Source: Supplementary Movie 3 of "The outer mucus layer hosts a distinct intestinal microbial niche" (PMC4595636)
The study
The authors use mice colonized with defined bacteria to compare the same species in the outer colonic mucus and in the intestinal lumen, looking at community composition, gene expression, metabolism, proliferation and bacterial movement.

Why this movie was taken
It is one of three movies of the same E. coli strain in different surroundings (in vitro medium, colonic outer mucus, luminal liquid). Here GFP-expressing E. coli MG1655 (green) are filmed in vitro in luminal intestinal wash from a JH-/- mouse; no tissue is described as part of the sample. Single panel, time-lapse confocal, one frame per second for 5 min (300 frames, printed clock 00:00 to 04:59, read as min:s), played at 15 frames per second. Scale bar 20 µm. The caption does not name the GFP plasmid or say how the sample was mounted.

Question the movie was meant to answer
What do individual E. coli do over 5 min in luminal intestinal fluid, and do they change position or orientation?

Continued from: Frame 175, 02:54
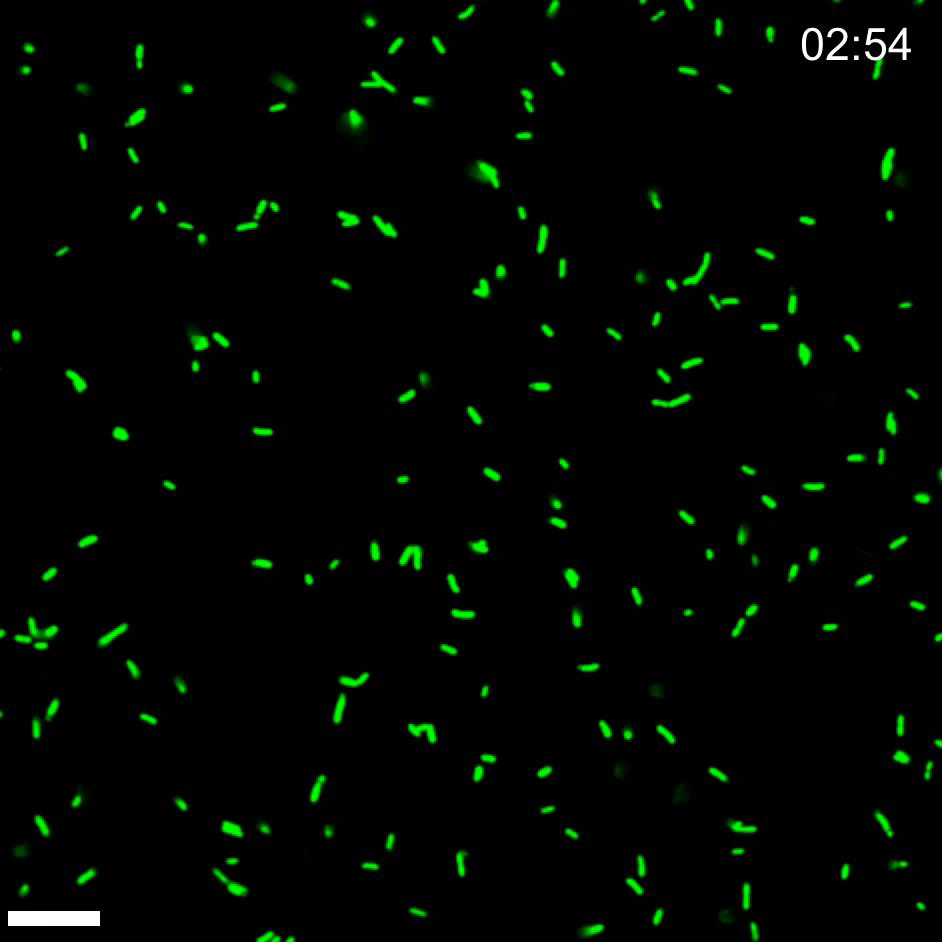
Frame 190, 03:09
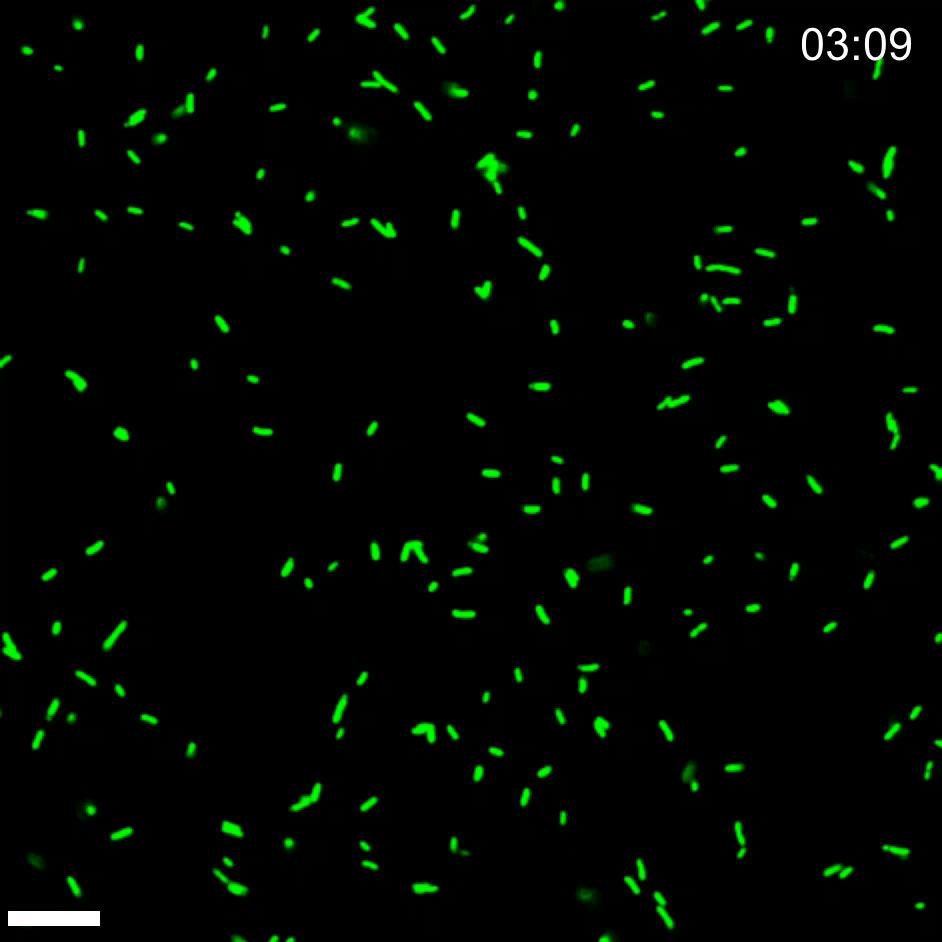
The long *E. coli* toward the right is pivoting about one end. Its neighbour leaves by 02:56, then one end stays nearly in place while the other sweeps counter-clockwise through about 110° by 03:06. A cell this long, held at one end, would typically turn far less by thermal motion, so flagellar drive is likely. The long rod above mid-field keeps turning counter-clockwise through more than one full turn, about 28° per second, although short cells touch it. Both are much slower than the several-per-second spin of flagellum-tethered *E. coli* in other work, perhaps because the long body drags near the glass.

The compact side-by-side pair toward the right turns clockwise and travels about 13 µm in 15 s, mostly after 02:59, so it is carried by at least one swimming partner and stays together while moving. Below mid-field a single rod runs about 36 µm in the same 15 s. The newly stopped rod between these cells keeps its place and angle throughout.

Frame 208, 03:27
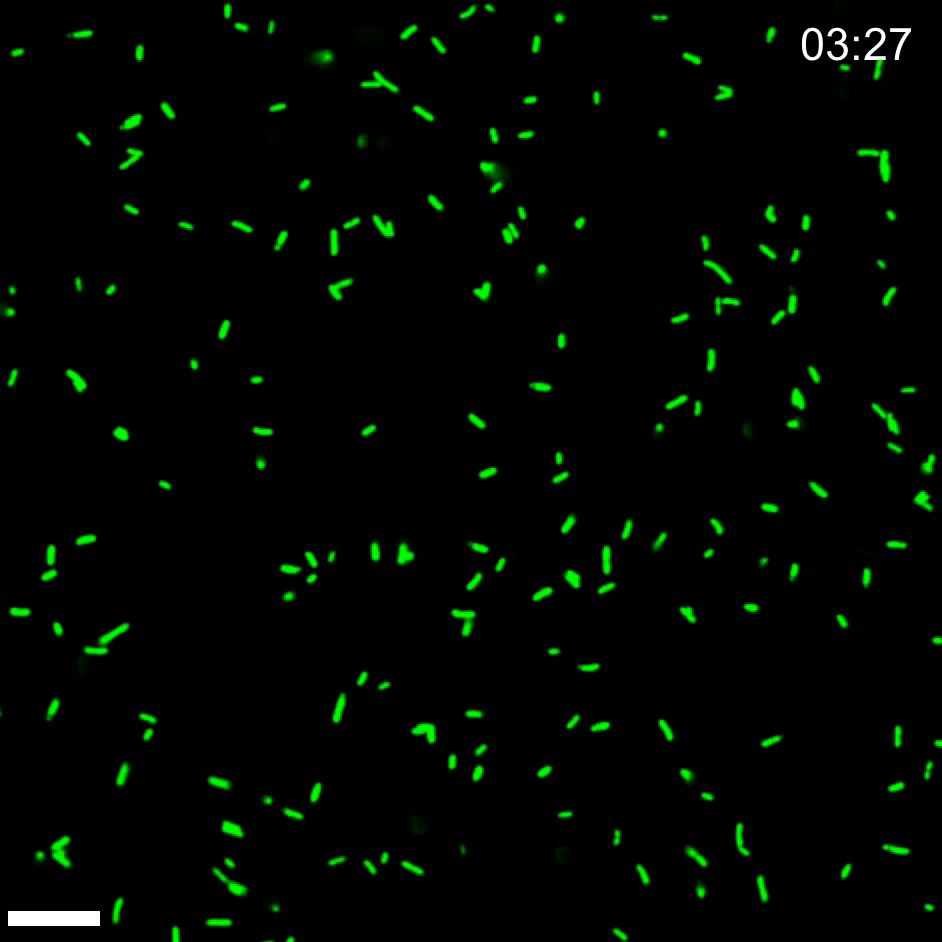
A surface hold on one *E. coli* gives way and its drive reappears. The rod that stopped at 02:36, below the long rod, lets go at about 03:14 and immediately resumes its clockwise circling, again close to one turn in 3 s within about 2 µm of the same spot. Its flagella were therefore still able to turn it after about 38 s of standing still, and its return to the same place suggests that one pole stayed tethered.

The compact pair behaves similarly on a shorter scale: it keeps one angle from 03:13 to 03:19, then turns clockwise again, while shifting only 4–5 µm. Above mid-field a free rod runs nearly straight for about 51 µm in 11 s, at 4.7 µm/s, dimming briefly as it leaves the focal plane.

The long rod toward the right tilts further by 03:12, then keeps its place and angle to 03:27, so its sweep was a temporary bout. Beneath it, the fixed pair's mobile partner settles upright.

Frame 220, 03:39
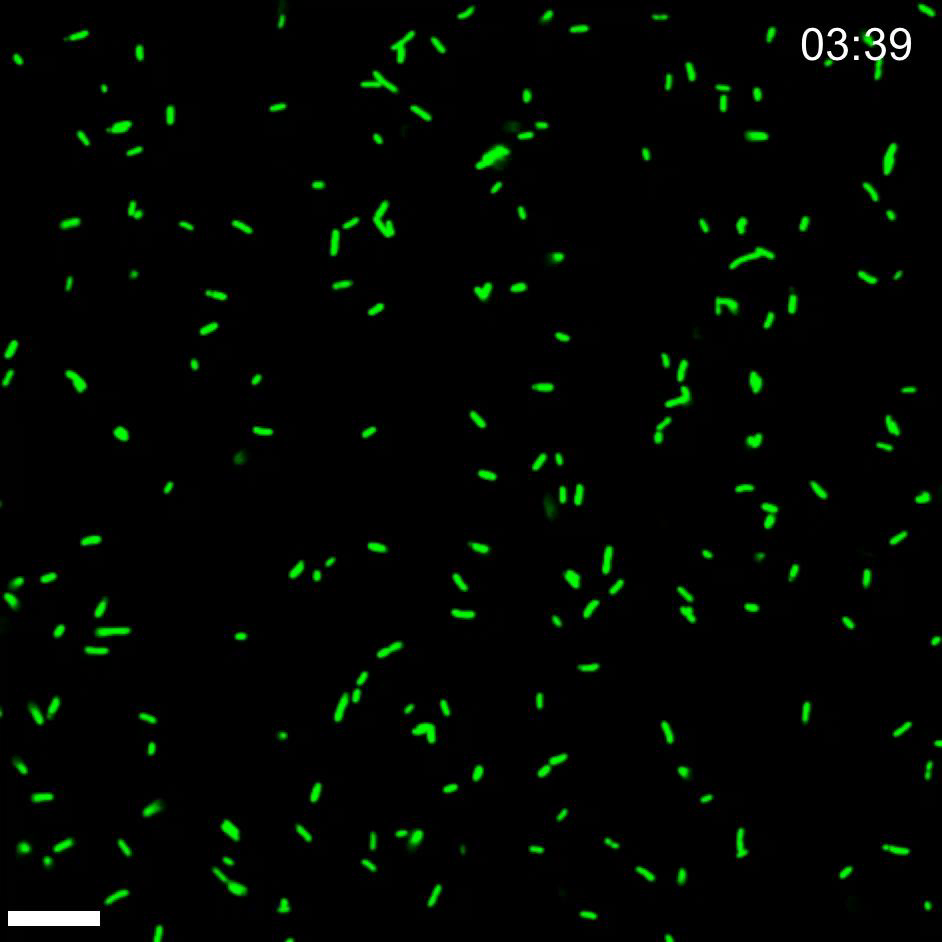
The long *E. coli* toward the right is leaving the spot it has occupied since about 01:30, so its surface hold, like that of the smaller rod below it, is reversible. It barely moves until 03:29, then turns steadily through about 70° while its body shifts some 6–7 µm by 03:39. Both ends are displaced, so pivoting about a fixed end no longer suffices. This exceeds typical diffusion for its length, and with other cells plainly swimming, flagellar drive is likely. It then meets another rod at its leading end. Near the upper left edge, for comparison, a short free rod covers about 41 µm in 10 s and exits.

Below the long rod, the circling rod keeps turning clockwise until other free cells gather there from about 03:33. They collect around one fixed rod and form a loose group that rearranges into a chain by 03:39. Swimming brings cells to an attached one, and brief contact accounts for the crowding.

At lower left, a long rod swings level, then stays level. Many other attached rods hold position, ruling out general drift.

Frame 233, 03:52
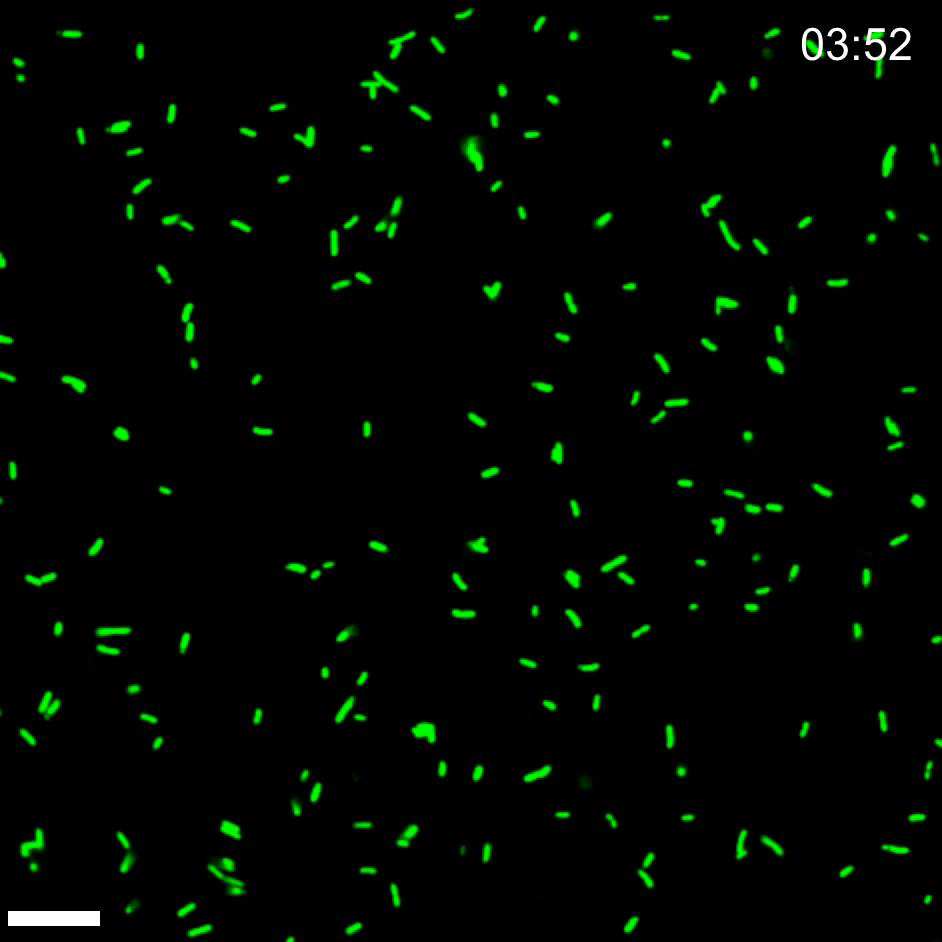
The long *E. coli* toward the right finishes moving away from the spot it had held and may be catching on the surface again. It hinges against the rod it met, folding into a Λ by 03:43, and is apart from it by 03:46. It turns about 90–100° in all and shifts roughly 6 µm, mostly before 03:48. Both exceed typical thermal motion for so long a cell, so it was probably driven, although the partner could have pushed it. It then moves little to 03:51, too short a pause to prove renewed attachment.

The compact pair further down, which had been turning, now keeps one place, with only a small change of angle, so it too has probably caught. Below the long rod, the free cells scatter again while the fixed rod at their centre stays level and in place, supporting its role as a temporary meeting point. In the lower half a short free rod runs about 35 µm in 9 s, at 4.5 µm/s, and other free cells still favour clockwise turns. Catching and free swimming continue together.

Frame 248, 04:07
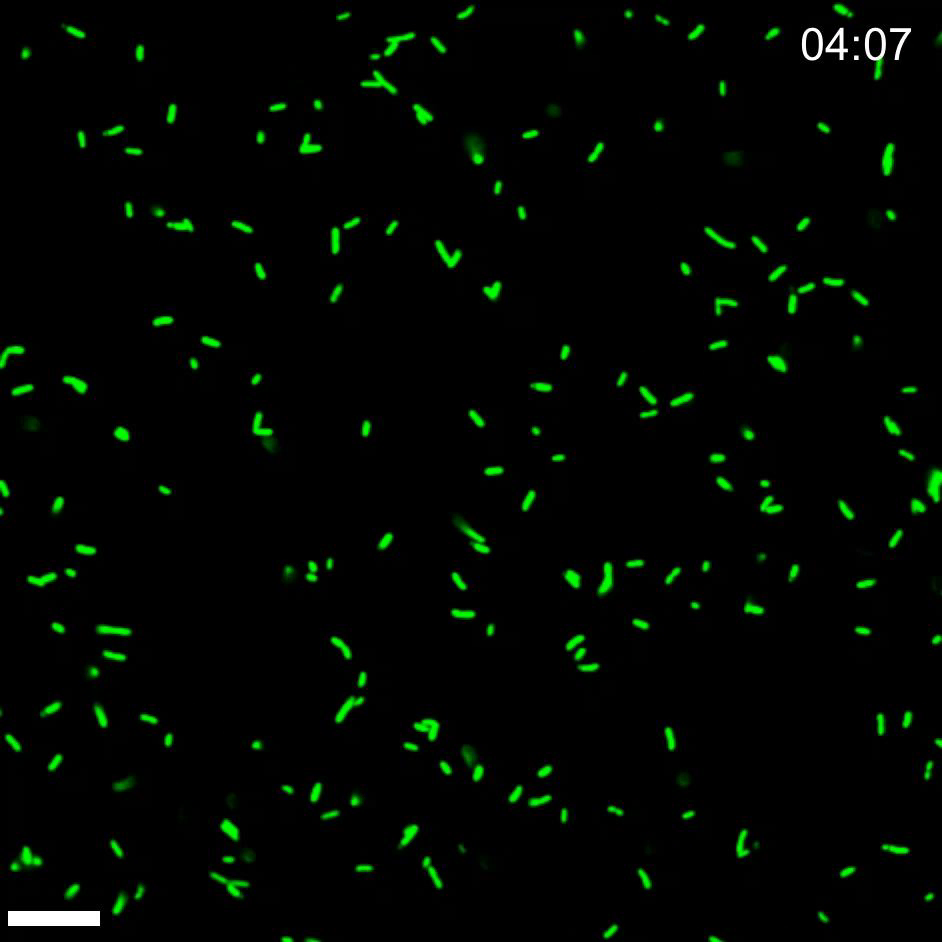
The long *E. coli* toward the right has probably caught on the surface again. It turns about 30° by 03:54, then keeps essentially the same place and angle for 13 s. A free cell of that length would typically rotate tens of degrees by Brownian motion in that time, so this pause is better evidence for renewed attachment than the one at 03:52. Beneath it, the fixed V-shaped pair holds.

Farther below, free cells again gather around the level fixed rod, touching it as a branched group by 04:02 and separating by 04:07. The fixed rod tilts roughly 20° while shifting little, so it probably pivots loosely.

Free cells still swim: near the upper middle one rod covers about 29 µm in 13 s, and below centre another makes about one and a half clockwise turns at 2 µm/s, returning within about 5 µm of its start. A circling swimmer like this covers a long path yet gains little ground, so comparing only its start and end would hide its propulsion. No general drift is apparent.

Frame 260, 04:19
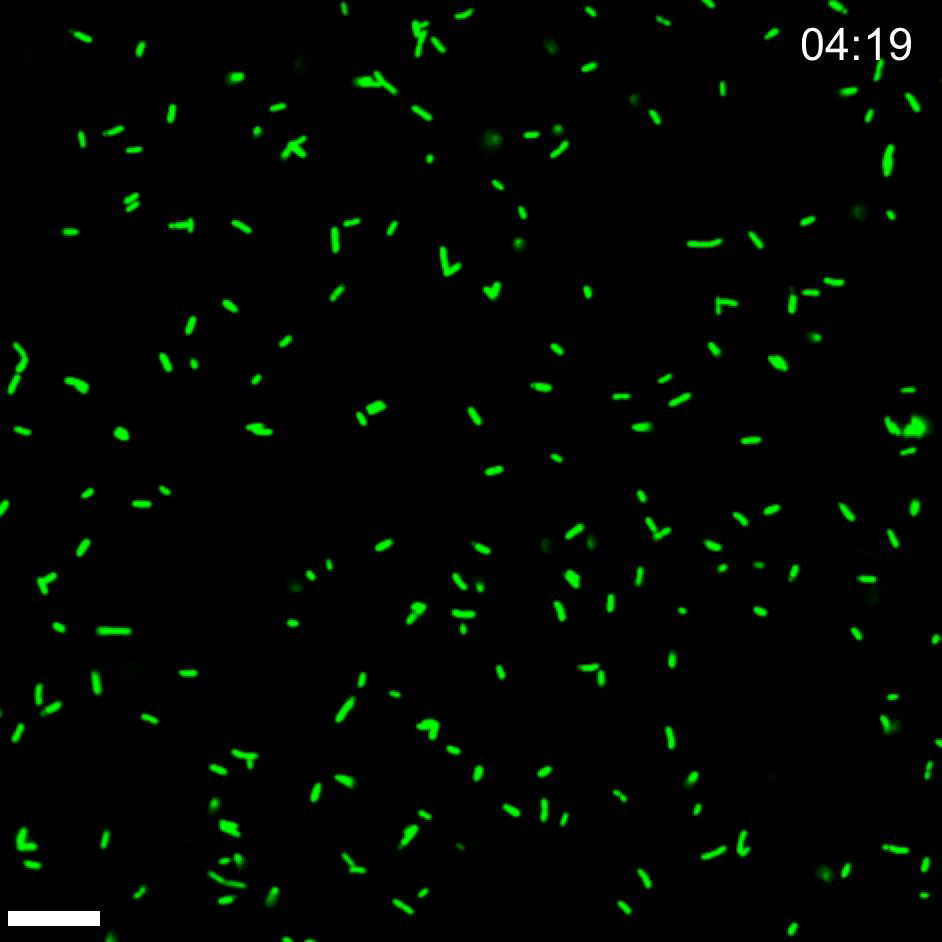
Single swimmers remain the most directed movers: at lower left one rod covers about 41 µm in 12 s at 4 µm/s, and another about 35 µm. A bright, partly blurred clump of several *E. coli* also comes in at the right edge. Probably the same group throughout, it changes shape but stays together and travels about 13 µm in 12 s, stopping against an attached rod by 04:19. That is several times typical diffusion for such a bulky object, and the fixed rods around it do not move, so one or more members are probably swimming, although exchange of cells in and out of focus could exaggerate the shift.

The long rod toward the right holds until about 04:13, then levels by some 30° and shifts roughly 3 µm by 04:17, both ends moving. Its hold was thus brief. The fixed V beneath it stays. Below that V a small rod turns clockwise about once in 3–4 s on one spot, so spinning in place is not confined to the one cell followed earlier.

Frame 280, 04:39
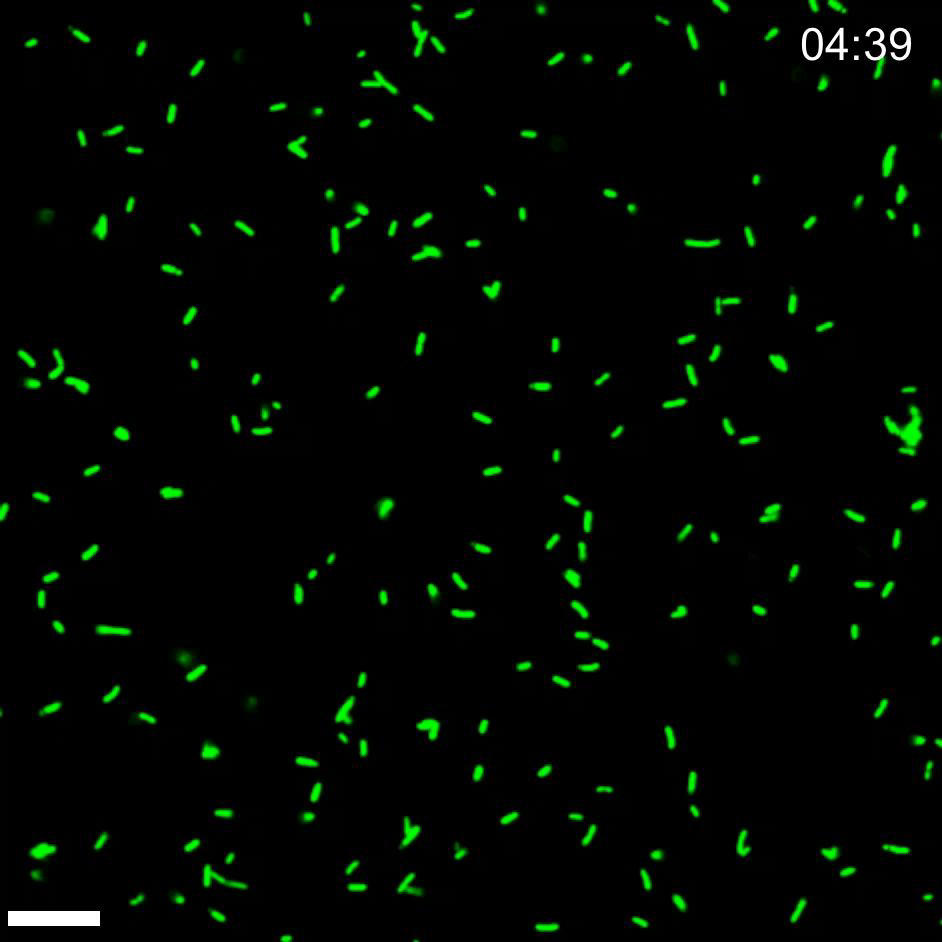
The surface hold of individual *E. coli* is a repeated catch-and-release. The long rod toward the right, having shifted by 04:19, keeps nearly the same place and angle for the full 20 s, so it has probably caught again. The fixed V beneath it stays.

The clump at the right edge goes little further. It stays against the attached rod and changes from a compact mass into a branched group by about 04:27, then folds up again, as loosely joined cells would when some of them are still pushing.

Free cells loop close by. In the lower half a rod makes nearly two clockwise turns of about 4 µm radius at 2.4 µm/s and ends within about 4 µm of where it began, while another rod crosses the middle of the field, covering about 38 µm in 20 s. Below centre, cells near a fixed rod form a loose line of mostly separate rods by 04:39, probably by chance, since no common direction of movement is apparent.

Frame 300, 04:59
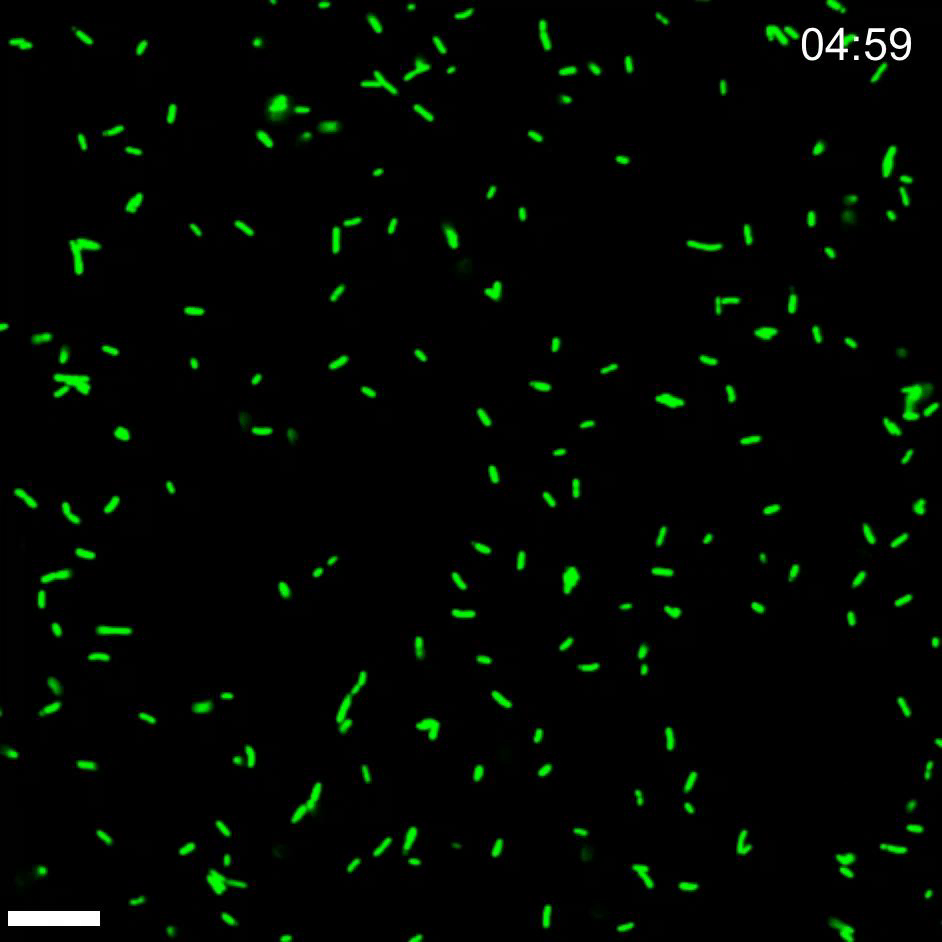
By the end, the free *E. coli* are still swimming while the attached cells hold their ground. One rod runs down through the middle of the field, about 66 µm in 20 s at 3.4 µm/s, its body along its path, and others loop clockwise. Two rods right of centre touch by 04:46, close side by side by 04:49 and keep that place and angle to 04:59, probably because one was already attached. The clump at the right edge reshapes, shifts a little and partly blurs as cells leave focus. The long rod toward the right and the V beneath it hold.

Over 5 min, then, cells in luminal fluid run, circle and spin at a few micrometres per second, with a lasting clockwise bias that Brownian motion cannot give. They catch on a surface and let go, and most contacts between them are weak. Slightly more cells stand still at the end than at the start. No clear division was traced. Swimmers much faster than about 10 µm/s would be hard to link at one frame per second.

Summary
GFP-lit *E. coli* in luminal fluid swam, slowly, among cells that were stuck or spinning in place. Free cells kept their heading for a few seconds, moved about 1–5 µm/s, and traced smooth runs, arcs and loops from about 8 to 30 µm across. About 64% of turns were clockwise as displayed, a bias present in every interval. Clear runs include 112 µm in 26 s from 02:06 and 66 µm in 20 s from 04:39. About a third of in-focus cells held still over any 10 s, ruling out flow. Holds were reversible: the long rod toward the right caught around 01:30, pivoted at 02:54–03:06, moved off at 03:29–03:48, then caught again by 03:54 and 04:19. A smaller rod spun clockwise about once in 3–4 s from 00:39, stopped at 02:36 and restarted at 03:14. Contacts between cells were mostly brief, though some pairs lasted, and one turned clockwise and travelled as a unit. No division or common direction of travel was traced.

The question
Individual *E. coli* change both position and orientation, and flagellar propulsion is the main cause for many free cells. Lasting headings and a shared turning sense cannot come from diffusion, and neighbouring free cells do not move together. In the companion in vitro movie, measured the same way, cells of this strain show neither feature; their spread per second (about 1.3 µm²) fits diffusion alone. In the mucus movie the bacteria look stationary. The three samples differ in more than the fluid, so the cause of the difference stays open. Some held cells change only orientation: a long rod on the left goes from nearly upright at 00:00 to level by 03:52 and stays level at 04:59. Flagella are unlabelled, and one frame per second cannot follow the fastest swimmers.

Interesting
First, the clockwise bias suggests swimming next to a surface. *E. coli* circle clockwise over solid surfaces seen from the liquid side (PMC13078776) and counter-clockwise under a free air–liquid surface (PMC5822344). Fairly sure of surface swimming, but the viewing side is not stated; test by focusing at known depths.

Second, attachment turns over and may build up. Cells holding still for 10 s rose from about 29% to 38% of those in focus; 28 of 45 sites held in the first 30 s were empty at the end, while 48 of 60 held in the last 30 s were new. Fimbriae, flagella or settling could explain this. Moderately sure; test by counting dwell times on coated glass with *fim* and *fliC* mutants.

Third, swimming is slow: the tracked cells move at a fraction of the 20 µm/s often used for *E. coli* (PMC4438609). Surface drag, fluid thickness or low proton-driven power are possible, and the tracking favours slower cells. Test with faster imaging, a *motA* control and measured viscosity. Cells also meet often yet mostly part; without IgA little may cross-link them, which wild-type wash or added IgA would test.

